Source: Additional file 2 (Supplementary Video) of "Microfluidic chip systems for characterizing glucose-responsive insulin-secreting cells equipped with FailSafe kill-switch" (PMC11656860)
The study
The authors use doxycycline (dox)-inducible, β cell-specific expression of the Yamanaka factors (OKMS: Oct4, Klf4, c-Myc, Sox2), stopped part-way, to try to derive cell lines from mouse β cells, and then test those lines.

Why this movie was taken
It belongs to a pilot experiment used to choose when to stop reprogramming. Pancreatic islets from tamoxifen-treated quadruple-transgenic mice are cultured and filmed by confocal fluorescence microscopy. Green is EGFP driven by the mouse insulin promoter (MIP), marking β cells; a second, very weak EGFP comes from the Rosa26 transgene after Cre excision. Red, where present, is mCherry linked to OKMS. The caption gives this file as the plus-dox condition; Additional file 3 is the no-dox counterpart. Nothing printed in the frames confirms the condition, so the dox assignment is not certain. Single panel, one islet, 86 frames; the frame interval and total duration are not stated. Scale bar 100 µm.

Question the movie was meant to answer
How do the insulin-promoter (green) and OKMS (red) reporter signals in the islet behave over time in culture?

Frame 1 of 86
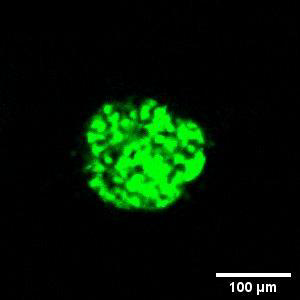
This is a mouse pancreatic islet, a mini-organ in which insulin-secreting β cells make up most of the tissue, alongside α, δ and other endocrine cells, plus capillary and stromal cells. β cells normally sense glucose through metabolism and calcium entry, and keep the insulin gene active with transcription factors such as Pdx1 and MafA. Here that identity is read out by EGFP on the insulin promoter. Tamoxifen-activated Cre has probably unlocked the Rosa26 transactivator in β cells, so doxycycline, if present, should switch on OKMS and its linked mCherry. Reprogramming factors typically silence the somatic programme before any pluripotency appears, so the test is whether mCherry rises and insulin-promoter activity falls.

At the start, the β cells still carry abundant insulin-promoter EGFP throughout an islet about 150 µm across. They pack into a nearly continuous mass in the core and on one lobe, while on the opposite side they sit as separate cells or small clusters. The cell-sized dark gaps probably hold non-β cells, former vessels or β cells lacking reporter. No clear mCherry is visible, which fits OKMS being off or not yet matured to detectable levels. EGFP looks saturated, so modest early declines could be hidden.

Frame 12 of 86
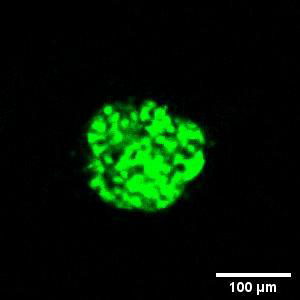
The β cells keep their insulin-promoter reporter on while making small, local changes of contact, and the islet holds its lobed outline, with its projected area down by only about 2%. Within the core, the small round gap lengthens into a slit separating two β-cell groups, mostly by frame 10. A second gap, higher in the core, does the reverse and starts to fill with labelled cytoplasm. The slanting cleft between core and lobe stays open along its length. Contacts are therefore loosening at one place and tightening at another, and most separate cells on the opposite side stay recognisable, so this looks like local remodelling, probably as the islet settles in culture. A slight change in focal depth could also swap labelled and unlabelled cells in the confocal section.

mCherry is still not detectable, so there is no sign yet of OKMS expression. Persistent EGFP is weak evidence for continued insulin transcription, because standard EGFP typically lasts about a day in cells and would outlive an early promoter shutdown.

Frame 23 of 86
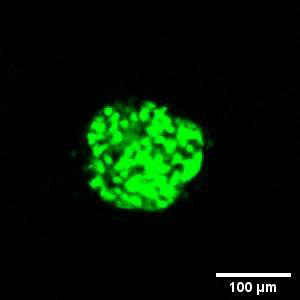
The β cells keep remaking local contacts without any visible switch in identity, and inside the core the balance now tips toward tightening. The slit within the core shortens and partly fills with labelled tissue, the gap above it goes on filling, and a dim patch lower in the core brightens as labelled cells close over it. Beside the lobe the slanting cleft stays open, so core and lobe do not join. Small changes in cell shape or position, with adhesion through E-cadherin holding the tissue together, probably explain this, although cells tilting through the confocal section would look similar. The lobe's outer margin draws in by only 1–3 µm and the projected area falls by about another 2%, too little by itself to establish compaction of the whole islet.

The insulin-promoter EGFP remains strong, and no convincing mCherry appears. If dox is present, the OKMS reporter is still below detection. Most labelled groups keep their neighbours, giving no sign of widespread β-cell loss or dispersal.

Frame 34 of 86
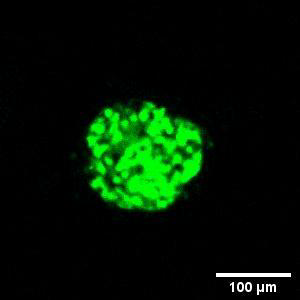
The β cells in the core draw into a more continuous mass, closing small spaces between neighbours while the islet's overall plan holds. The slit inside the core keeps shortening after about frame 25 and ends as a rounded gap, and the notched upper margin of the core smooths as labelled cytoplasm fills between adjacent cells, leaving only small dark spots. Cadherin-mediated adhesion and actomyosin tension probably pull the cells together, as in other cultured islets, though a slow drift through the confocal section could produce the same filling.

This tightening is local: the cleft beside the lobe persists, and the separate β cells opposite keep their positions, with no sign of them joining the core. The lobe's margin draws in by only another 2–3 µm.

Insulin-promoter EGFP stays strong and mCherry remains undetected, so the β cells reorganise without visible reprogramming. Their cohesion also argues against widespread death at this stage.

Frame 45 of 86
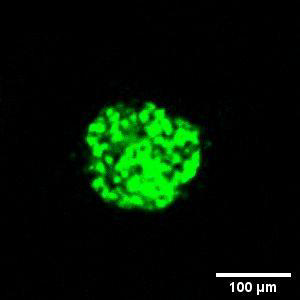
One β cell in the lobe steadily loses visible EGFP while its neighbours stay bright. It sits isolated in a dark gap, shrinks from about frame 39, and by frame 45 is a small dim remnant. Its neighbours do not fill the space, so the gap now reads as one larger opening. The cell may be dying, or sinking out of the confocal section. Loss of insulin-promoter activity alone is less likely, since it would probably dim the cell slowly at constant size, and no mCherry appears in its place.

The nearby rim supports a change in the section: the lobe's upper edge turns patchy and dimmer, and its outer margin draws in by another 2–3 µm. This could be the lobe contracting or tilting slightly.

The core stays cohesive, but its tightening has stalled: its central gap persists and a small space beside its lowest cells becomes clearer. Most β cells keep strong EGFP, and OKMS remains undetected.

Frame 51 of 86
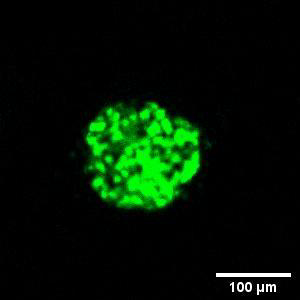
The β cells stand out more clearly from one another because EGFP signal falls modestly across the whole islet after holding steady until now. In a fixed outline the mean drops about 7% between frames 45 and 51. Every region dims, by roughly 3% in the saturated core and up to 7% at the margin opposite the lobe, and the weaker signal between cells and at their edges falls most. The cluster above the core, which was nearly fused, therefore resolves into separate rounded or elongated cells from about frame 47, and the upper core looks more broken up.

The cells keep their positions, so they are probably not migrating apart. The speed and breadth of the fall suit the islet or focus drifting through the confocal section. A shared loss of EGFP or slight cell rounding remains possible, and steady bleaching is less likely because the signal held through about the first 40 frames. Saturation hides how far the brightest cells fall.

The dim remnant in the lobe has almost vanished without recovering, which fits death or exit from the section.

The core's earlier tightening now looks partly reversible. mCherry remains undetected, so the dimming cannot be tied to OKMS.

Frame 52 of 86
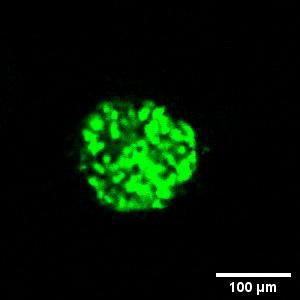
The islet as a whole has shifted by about 5 µm in a single frame, and the confocal section now probably cuts its β cells at a different depth. Many cells change apparent shape at once while the islet's width and overall plan hold. That is too abrupt and widespread for the slow remodelling seen so far. The parts of the islet shift unequally, so a sideways movement of the dish alone does not explain it; the islet may have rolled or settled, or the focus may have been adjusted. A longer gap between frames is also possible.

The cluster above the core looks fused again, the lower core splits into two groups, and the lower rim strip becomes patchy. The lobe's dim upper edge is bright again, and a round EGFP-positive cell appears in the gap where the remnant faded. It may or may not be the same cell, but this weakens the earlier suggestion of death and favours exit from the section. Total EGFP in the section does not recover, so the jump restores signal in places without settling whether the recent islet-wide dimming was optical or a real loss.

EGFP remains strong and mCherry undetected.

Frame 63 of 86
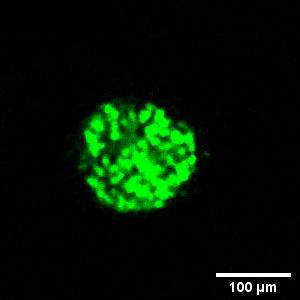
After the jump, the β cells return to slow, uneven rearrangement, and most can be followed in place. From about frame 56, labelled cells at the base of the cluster above the core close around an unlabelled gap, while the ring of β cells at the top of the core stays closed. Elsewhere contacts seem to tighten slightly: bright signal along the islet's far margin, opposite the lobe, grows by about 5% as some neighbouring cells touch, and the notch between lobe and lower core smooths out. Such local changes probably reflect cells shifting and changing shape under adhesion and cortical tension, or continued slow tilting of the islet through the section.

The lobe's thin upper edge loses about half its signal, mostly by frame 56, while cells just inside it stay bright, which fits that margin leaving the section better than a shared insulin-promoter shutdown. The round cell in the lobe's gap persists at about the same brightness, so it was not a passing appearance.

EGFP remains strong overall, no longer falling, and mCherry undetected, leaving still no visible sign of OKMS-driven loss of β-cell identity.

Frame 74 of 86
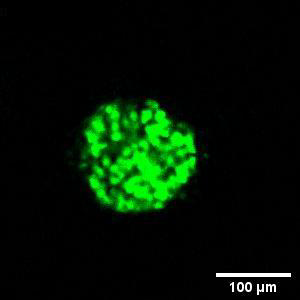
A β cell on the islet's top edge starts to come away. A dimmer EGFP-positive cell has sat there across two bright neighbours; it brightens and arches outward at frames 72–73, and by frame 74 it projects beyond the margin as a patchy body. Because it was already in view at the surface, it is more likely protruding or being shed than entering the section. EGFP cannot say whether it is dying.

Elsewhere the β cells keep separating slightly at some contacts while the islet stays cohesive, a continuation of the slow remodelling. On the side opposite the lobe, a rod of fused EGFP narrows from about frame 69 and resolves into rounded cells that stay in line. The gap in the cluster above the core widens toward the lobe, and a small notch in the lower core lengthens into a slit. Cortical tension could round the cells as contacts relax, though slow tilt through the confocal section would also expose such gaps. In the lobe, the round cell elongates toward its bright neighbours.

Most β cells remain bright, and mCherry is still undetected. The loosening therefore comes without visible OKMS expression or broad loss of insulin-promoter reporter.

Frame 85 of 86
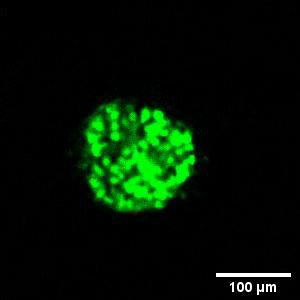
The islet probably sheds a cell or a large cell fragment from its top edge. The EGFP-positive body lifting there moves outward and by frame 78 is a rounded sphere about 10–12 µm across, the size of a β cell, on a dim, narrow connection. It is gone by frame 79, and the surface where it sat is left empty while the bright β cells beneath hold their places. This favours detachment of a resident surface cell. The body may have been a dying β cell extruded from the surface, but EGFP cannot show death, and the body may have floated away or left the focal plane.

Elsewhere the slow loosening continues: along the lower margin opposite the lobe, a strip of β cells breaks into rounded, dimmer units. Relaxed contacts or slight tilt could explain this.

Most β cells still carry strong insulin-promoter EGFP near the end of the movie. The few faint red-channel specks are no clearer than background, so mCherry remains undetected. The movie therefore gives no visible evidence of OKMS activation, though a signal too weak for the display or an uncertain dox condition limits that conclusion.

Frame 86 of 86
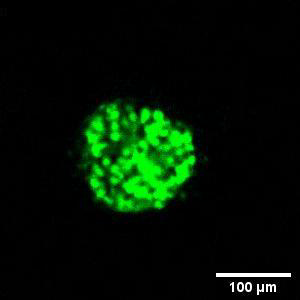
The islet does not visibly change in this last step: the β cells keep their positions, neighbours and strong insulin-promoter EGFP, and the small differences at cell edges are no larger than frame-to-frame flicker. The body lost from the top edge does not return, which remains consistent with shedding but does not prove it.

The movie therefore ends with a cohesive islet whose β cells have shifted and loosened some contacts, while most still carry the reporter and none shows convincing mCherry. The companion movie makes a no-dox islet the likelier reading. It is captioned as lacking dox, yet there mCherry spreads from a few cells to most of the islet within about 45 frames, while EGFP dims and its area shrinks. The two files or captions have probably been swapped, although failed induction or different imaging settings here cannot be excluded.

Total EGFP in this section ends about 20% below frame 1, through a smaller labelled area as well as lower brightness, and saturation hides part of any fall. Judging insulin transcription would need unsaturated imaging, a known time scale and direct measurement of OKMS and insulin transcripts.

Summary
In β cells, insulin-gene transcription factors keep the MIP-EGFP reporter on. If Cre has unlocked the transactivator and dox is present, OKMS and its linked mCherry should come on and β-cell identity should then weaken. Times are frame numbers because the interval is unknown.

At frame 1, largely saturated EGFP fills a nearly continuous core and lobe, with separate β cells opposite. Until about frame 34, the β cells exchange small gaps and contacts and parts of the core tighten. Between frames 45 and 51, EGFP falls by about 7% across the whole islet and cells look more distinct. An abrupt shift at frame 52 probably changes the confocal section, so comparisons across it are weak. Afterwards EGFP is nearly level, and contacts open slowly and unevenly. A cell on the top edge lifts at frames 72–74, is round by 78 and gone by 79, probably shed. At frame 86, the islet is cohesive and most β cells remain bright, but continuous EGFP covers less of the core than at frame 1. mCherry is never detected above background.

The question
The movie answers partly. Insulin-promoter EGFP persists in most β cells from frame 1 to frame 86. Total signal falls by about 20%, roughly half through a smaller labelled area. The fall is concentrated around frames 45–52 and the signal is nearly flat before and after, which suits drift and a changed section better than steady bleaching or progressive promoter shutdown. Saturation hides the size of any fall, and EGFP can outlast reduced transcription.

mCherry stays at background, so this movie gives no evidence of OKMS induction. The companion file (Additional file 3), captioned no-dox, shows the opposite: mCherry spreads from about 1% of the islet at frame 1 to about 55% by frame 19 and 85% by frame 43, while mean EGFP falls by nearly half. The two files or captions are therefore probably swapped, and this islet is most likely the no-dox control. Failed induction or different settings cannot be excluded. Read that way, the pair shows OKMS coming on with falling EGFP in one islet, and mostly persistent EGFP without OKMS here, but one islet per condition and no time scale cannot show when to stop reprogramming.

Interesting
First, the islet becomes rounder: the lobe's outer margin draws in, its notch smooths, and the width falls from roughly 160 to 150 µm while the height changes little. Most of this, with a projected area loss of about 8%, happens before the frame 52 jump. Tissue tension may be rounding the islet after isolation. Confidence is moderate for the outline and low for the cause, since tilt could mimic it. Z-stacks with and without a myosin inhibitor would test this.

Second, bright β cells become more separate while the islet holds together (frames 45 to 51, 74, 86). They may be weakening contacts, or weaker signal between them may be lost as the section drifts. Confidence is low. Membrane and E-cadherin labels, a nuclear marker and unsaturated volume imaging would distinguish these, and gap-junction coupling could be measured by calcium imaging.

Third, an EGFP-positive cell long resident on the top edge leaves it (frames 72 to 79) as a sphere of 10–12 µm, possibly a dying β cell being extruded. Confidence is moderate for detachment and low for death. A caspase-3 reporter and membrane-impermeant dye in z-stacks, compared between confirmed dox and no-dox islets, would test both.

